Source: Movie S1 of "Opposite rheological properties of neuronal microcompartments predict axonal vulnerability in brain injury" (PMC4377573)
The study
The authors grow primary cortical neurons from day-18 rat embryos on 10 µm wide laminin lines, which give each cell a bipolar shape, and use magnetic tweezers to pull on beads attached to the soma (cell body) or a neurite, to measure the mechanical properties of each compartment.

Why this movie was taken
It is a representative example of the pulling test on the soma. A 4.5 µm superparamagnetic bead coated with fibronectin, meant to link to the cytoskeleton through integrins, is bound to the soma of a bipolar neuron; magnetic tweezers apply a constant pulling force, directed mainly in the image plane. Single panel, greyscale transmitted light, no fluorescent marker. No drug treatment is mentioned for this cell; it is probably on the stiff (500 kPa) PDMS substrate, but this is not stated. Neurons were tested on day 4 or 5 of culture. The paper uses force pulses of 12 s or 850 ms; which applies here, the frame interval and the moments the force goes on and off are not given. 123 frames. Scale bar 10 µm.

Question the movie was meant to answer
What do the bead and the soma do over time when a constant magnetic force is applied to the bead?

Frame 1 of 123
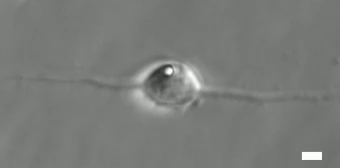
This cortical neuron is held in a bipolar shape by its laminin line: a plump soma roughly 25-30 µm long sends one thin neurite from each pole, both running along the adhesive track. The soma houses the nucleus, surrounded by cytoplasm rich in organelles, microtubules and neurofilaments, with a thin actin-spectrin cortex beneath the membrane. In neurons generally, microtubules and neurofilaments are packed into parallel bundles in the neurites, so the two compartments could resist force quite differently. The fibronectin-coated bead should engage integrins and, through adaptors such as talin, grip the cortical actin. Pulling it therefore asks how far the soma stretches at once, how much it flows under sustained load, and how much it recovers.

For now the neuron looks intact and mechanically quiet. The soma is smoothly rounded and bright-edged, as expected of a thick, healthy cell body, and both neurites are continuous. The bead lies over the soma near one lateral margin, between the two poles, and no membrane bulge or tether is drawn out around it. That fits an unloaded or barely loaded cell, though a single frame cannot show whether the force is on. The darker cytoplasm beside the bead may be a denser organelle region, with the nucleus probably in the paler part, but nothing here labels either.

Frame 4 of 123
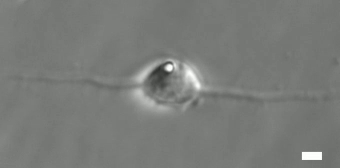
The soma is now yielding to a pull: the magnetic force is almost certainly on, and the bead has moved about 1.75 µm toward the nearby lateral margin, roughly perpendicular to the neurites. The steps shrink from one frame to the next, from about 0.7 to 0.45 µm, while the bead keeps advancing. This slowing creep is what a viscoelastic cell body would show under constant load, as elastic elements stretch and cytoplasm and crosslinks rearrange more slowly.

The response is not confined to the contact. The margin next to the bead is pushed out into a slightly sharper peak, but the opposite margin also moves about 0.8 µm in the direction of the pull, and the two poles move 0.2-0.3 µm. The neurites do not visibly shift. A little under half of the bead's travel is therefore the cell body being carried or tilted on its anchored base, and the rest is stretch between bead and far margin. The load must reach across the soma, probably through the cortex and whatever lies inside it, nucleus included. Bead and margin moving together suggests a firm attachment, though slip or rolling of the bead could add to its displacement.

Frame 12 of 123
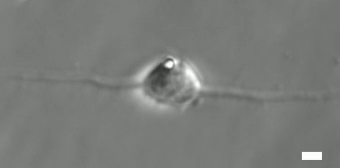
The soma keeps creeping under what is probably still a sustained load, but more slowly: the bead advances about another 1.6 µm over these eight frames, roughly 0.2 µm per frame against 0.45-0.7 µm at the start. Elastic elements probably took up load first, and slower processes such as crosslink turnover in the actin network and cytoplasm moving past organelles now set the pace. Creep alone does not tell whether this slow part is stored or lost. No plateau has been reached.

The margin follows the bead into a peak, and its flanks straighten toward the two poles, so the cortex seems to be carrying tension well beyond the bead contact. The far margin moves another 0.6 µm or so along the pull, and texture in the middle of the soma moves by a similar or slightly larger amount. Displacement therefore falls off gradually across the cell body rather than stopping near the bead. The neurites themselves stay in place, so the laminin anchorage holds while the soma leans and stretches above it. No thin tether forms, favouring a bead still coupled to the cortex over membrane peeling away.

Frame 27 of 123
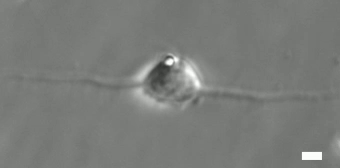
The soma is still creeping under what looks like an unbroken load, but it yields ever more slowly. The bead advances only about 1.2 µm in 15 frames, from roughly 0.12 µm per frame early in the interval to about 0.06 µm late, bringing the total to about 4.6 µm. A simple viscous fluid under steady force would hold a constant rate. The continuing slowdown fits delayed elasticity or the weak power-law creep reported for fibronectin-coated beads pulled on other cells [PMC8144563], in which crosslinks let go over a wide range of times while the stretched network takes up more load. Active cortical reinforcement at the integrin contact is possible but is not shown here.

The margin still rises with the bead, and the dark cytoplasm draws up toward it, so bead, cortex and adjoining cytoplasm appear to remain coupled. The far margin is also carried along, now about 2 µm from where it began, and the poles edge the same way by a few tenths of a micrometre. The soma is therefore both stretching and shifting bodily on its base, with the neurites still nearly fixed. No recoil or detachment is seen.

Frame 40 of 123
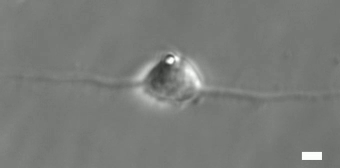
The soma is still creeping under an apparently unbroken load, and it has not clearly reached a plateau. The bead gains about 0.7 µm in 13 frames, taking the total to roughly 5.3 µm, or about 0.05 µm per frame on average. The advance is uneven: most of a half micrometre comes in the first five frames, little for the next seven, then a small step at the end. Steps this small are close to the measuring noise, so discrete yielding of bonds is only one possibility. A spring filling out to a fixed stretch should be nearly stopped. Power-law creep, or a small flow beneath the elastic response, could both continue like this, and only the recoil after release could separate stored from dissipated strain.

The margin keeps its peak around the bead, with dark cytoplasm still drawn up to it, so the bead-cortex link is probably holding without large slip. The far margin has now been carried about 2.5 µm along the pull. The neurites have also begun to shift slightly the same way, by 0.1-0.3 µm, so part of the late bead advance may be slow drift or refocusing rather than soma stretch.

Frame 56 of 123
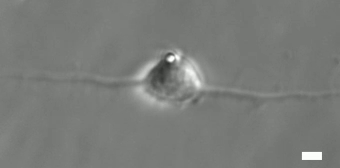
The soma is still creeping under an apparently unbroken load. The bead gains roughly another 0.9 µm in 16 frames, bringing the total to a little over 6 µm. The average, about 0.06 µm per frame, is no lower than in the last interval, and no large jump or reversal interrupts it. Roughly a quarter of this gain is shared by the neurites, so it may be slow drift. What remains still leaves power-law creep and a small steady flow hard to separate, but it weakens the idea that active reinforcement at the integrin contact has halted the deformation.

Inside the soma, the dark cytoplasm below the bead becomes a more distinct streak running from the contact toward the cell's interior. Organelles and cytoskeleton may be drawn into line with the pull, although a slight focus change, also suggested by the neurites' contrast, could produce part of this. The cortex stays peaked around the bead without a thin tether. The far margin has now travelled about 2.7 µm with the pull, so the soma itself is stretched by only about 3.5 µm between bead and far margin; the rest of the bead's path is the cell body leaning away from its anchored base.

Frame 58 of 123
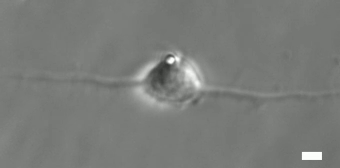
The soma is now recoiling, so the magnetic force has almost certainly been switched off. After holding its stretched position through frame 57, the bead springs back about 0.9 µm toward the cell body in one frame, directly against the former pull. Under continued load, slip or bond rupture would have let the bead move further outward, so this reversal points to unloading.

The prompt jump probably comes from stretched cortex and other elastic cytoskeleton releasing stored energy. It returns about 15% of the 6 µm extension, but the force may have ended partway between the two frames, so this is a lower limit on the fast elastic part. The rest is either elastic strain still being released or permanent flow, which the coming frames should separate.

The peaked margin lowers with the bead, so their attachment survives, but the soma remains strongly tented. The far margin swings back at the same moment by about 0.4 µm, nearly half as far as the bead. The whole cell body, not just the contact, had therefore been held off its resting position, and the anchored base pulls it back. The neurites beyond the poles do not move.

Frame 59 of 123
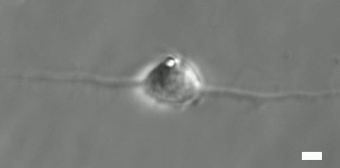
The soma is still recoiling fast: the cortex and cytoplasm pull the bead a further 1.3 µm back toward the cell body in one frame. That is more than the previous step, bringing recovery to about 2.1-2.2 µm, or roughly a third of the extension. A relaxing viscoelastic body under zero load should slow from the start, so the larger second step probably means the force ended partway through the preceding frame interval, or that the magnet's field took time to decay. The prompt elastic part of the recoil is therefore well above what the first frame showed.

The peak sinks with the bead and its flank becomes slightly more rounded beside the contact, as expected if cortical tension is easing while the integrin link holds. Dark cytoplasm still reaches up to the bead. The far margin returns a further 0.5 µm or so and the poles 0.2-0.3 µm, so the soma is both shortening along the pull and settling back over its anchorage. The laminin contacts and the soma's internal stiffness are probably both acting as springs.

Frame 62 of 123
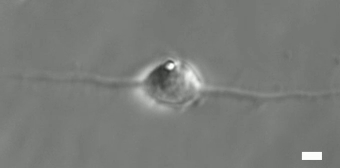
The soma keeps recoiling, but it now slows at each step: cortex and cytoplasm draw the bead back about 0.7, then 0.6, then 0.2 µm. Recovery reaches roughly 3.8 µm, about 60% of the measured extension. This decay supports a fully unloaded cell in which stored elastic energy is spent against internal drag, with slower crosslinked networks probably still relaxing. Most of the strain was therefore stored rather than lost to flow, so permanent flow can account for at most the remaining 40%.

Recovery in five frames exceeds the roughly 2.2 µm gained in the first five frames of pulling, which a simple linear material would not do. The cell may already have been partly stretched in the first frame, or the force may have built up gradually or grown as the bead neared the magnet. Strain-stiffening or actomyosin contraction could also add to the recoil; the movie cannot yet distinguish these.

The peaked margin subsides into a blunter shoulder with the bead still attached. The far margin has also returned about 60% of its way, in step with the bead, so bodily displacement and stretch of the soma are relaxing together. The neurites hold their places.

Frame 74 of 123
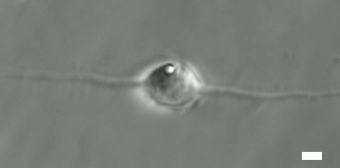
The soma has passed from fast recoil into slow recovery. The bead returns another 1.6 µm or so over 12 frames, about 0.13 µm per frame on average, against 0.2-1.3 µm per frame just after release. Recovery now totals roughly 5.3 µm, about 85% of the measured extension, and has not stopped. Strain that went in slowly is also coming out, probably as stretched cytoskeletal networks relax against cytoplasmic drag and crosslink turnover.

A steady flow behind the late creep, at about 0.05 µm per frame throughout the pull, would have left over 2 µm unrecovered, but only about 1 µm remains. A passive linear power law matched to the creep does no better: it would still leave about 3 µm at this point. Delayed elasticity fits the completeness, but the recovery is faster than the creep would predict. The cell may have been stretched before the movie began, the force may have grown during the pull, or actomyosin contraction could be actively restoring shape.

The margin settles into a smoother arc as the bead retreats with it, so cortical tenting is largely relieved and the attachment holds. The far margin is back to within about 0.3 µm of its starting place.

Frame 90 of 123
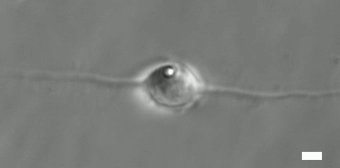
The soma is completing its slow recovery, and little if any of the measured strain now looks permanent. Cytoplasm and cortex draw the bead back roughly another 1.2 µm in 16 frames, slowing from about 0.11 to 0.04 µm per frame. Recovery reaches about 6.5 µm, slightly exceeding the 6.2 µm or so gained after frame 1. Most of the late creep was therefore probably stored rather than lost as irreversible flow. Yet it has come back in fewer frames than the pull lasted, sooner than a passive linear network with such long-lasting creep should allow.

The bead has passed its first-frame position, which fits my suspicion that the soma was already partly stretched when the movie began. If so, the true extension is underestimated and some unrecovered strain could remain. Actomyosin contraction pulling inward could look the same.

The margin near the bead rounds into a smooth arc, so cortical tenting is nearly gone, and the bead stays attached. The far margin is also back near its starting place, consistent with largely reversible stretch and displacement of the whole cell body. The neurites drift slightly toward the former pull side, opposite to the soma's return, so their shift is not part of the recoil.

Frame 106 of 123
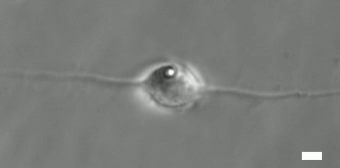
The soma has essentially finished relaxing. Over these 16 frames the bead moves only about another 0.3 µm back into the cell body, and most of that comes in a short step near the end after some ten frames of near-stillness. A change this small and irregular is comparable to the slow drift of the neurites, so it need not be a true tail of relaxation. It also makes steady, ongoing actomyosin shortening less likely, although a contraction that had already died away would look the same.

Total recovery now exceeds the extension measured from frame 1 by about 0.5 µm, which keeps alive the idea that the soma was already partly stretched at the start. Without a true resting position, a small permanent strain still cannot be excluded.

The far margin stays in place to within about 0.1 µm, and the two neurites continue to edge 0.3 µm toward the former pull side, probably through drift or focus. The margin keeps its smooth arc with the bead attached, and no tether or rupture scar is visible.

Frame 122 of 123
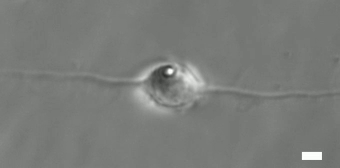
The soma has essentially reached a resting state, with its stored strain almost fully discharged. Inward recovery is no longer detectable. Over these 16 frames the bead shifts by 0.4-0.5 µm slightly outward; the middle of the soma, the far margin and the poles shift the same way by about 0.2 µm, so roughly half of it is the cell body or the field moving as a whole. A renewed pull is unlikely, as the first loading step was about 0.7 µm in a single frame and the margin shows no new peak.

The plateau argues against continued inward shortening by actomyosin, though steady contractile tension balanced by the cell's own elasticity would look just as still. Passive relaxation of cortical actin, cytoplasm and perhaps the nucleus could produce such an end state. The recovery was nevertheless faster and more complete than the creep alone predicts, so an active contribution or an incompletely recorded loading remains open.

The margin stays rounded and the bead attached. The cell body therefore behaves as a largely reversible viscoelastic body, although without a known unloaded position a small permanent strain could remain hidden.

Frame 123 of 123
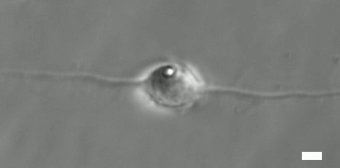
The soma stays at rest: bead, cortex and both neurites hold their places from the previous frame, and any bead shift is below 0.2 µm, near frame-to-frame flicker. One still interval adds little by itself, but it agrees with the plateau already reached, and the fibronectin-coated bead remains attached through the whole cycle of loading and release.

Across the movie, the cell body yielded quickly and then crept without a clear plateau. After release it recoiled promptly and then recovered more slowly, regaining essentially all the measured extension. The far margin followed the bead out and back by a little under half its travel, so the load displaced the whole soma on its anchored base as well as stretching it. Cortex, cytoplasm and probably the nucleus stored the stretch, while the laminin-bound neurites resisted the displacement and helped bring the cell back.

Stiffness cannot be read from this without the applied force, and because the bead's path includes movement of the whole soma, it overstates how far the cell body itself was stretched.

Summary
This neuron's laminin-bound neurites anchor the cell while a bead, probably linked through integrins to cortical actin, pulls on one side of the soma. The frame interval is unknown, so times are frame numbers; if the pull was the 12 s pulse, frames would be about 0.2 s apart. By frame 4 the bead had moved 1.75 µm, in steps shrinking from about 0.7 to 0.45 µm. It then crept to about 4.6 µm at frame 27 and just over 6 µm by frame 56, with no clear plateau. The margin rose into a peak around the bead, and the opposite margin was carried about 2.7 µm the same way. Unloading, inferred from the reversal, came around frames 57-58. Both sides of the soma recoiled together, fastest at frame 59. Recovery was about 60% at frame 62 and 85% at frame 74, and was essentially complete by frame 90.

Both neurites end about 1.4 µm toward the pull side. They shifted gradually and did not recoil at release, so this is probably drift or focus change rather than a response to the force.

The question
Under load the bead moves quickly, then creeps ever more slowly; the soma tents outward with it and also shifts bodily on its base (frames 1-57). After release both return, fast then slow, with the bead ending within about 0.5 µm of its first position (frames 58-123). This is viscoelastic behaviour with mostly recoverable strain.

The movie answers clearly for the sequence of bead and soma movements, and partly for the mechanics. Force, frame interval and switching times are missing, so stiffness and viscosity cannot be derived. The bead already moves between frames 1 and 2, so it may have been under load from the start, and small permanent strain remains possible. One cell also cannot show what is typical.

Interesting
First, recovery was faster and more complete than the creep predicts. From frame 1 the creep roughly follows a power law with exponent near 0.4, within the 0.1-0.5 range reported for most cells [PMC8523554], but a passive linear material of that kind would still keep about 2 µm of strain at the end. Earlier loading, a force that grew as the bead moved, nonlinear stiffening or active contraction could explain this. I am fairly confident of the mismatch, but not of its cause. Recording before the pull and varying its length, with and without blebbistatin or latrunculin, would separate these.

Second, almost half of the bead's travel was the whole soma being displaced, so the cell body itself stretched by only about 3.5 µm. I am confident of this movement, because the far margin recoils in the same frames as the bead. Bead motion alone would therefore mix soma compliance with the give of its anchorage. Tracking both margins, on lines of different adhesiveness, would separate the two.

Third, the interior moves with the bead and returns. The nucleus may share the load: in the same paper's Hoechst movie of another soma, the nucleus shifts with the pull, is indented where the bead meets it, and largely moves back, and the confocal stack shows a nucleus filling much of a soma. I am moderately confident of this by analogy, since nothing labels the nucleus here. Nuclear and actin labels during pulling would map the strain.

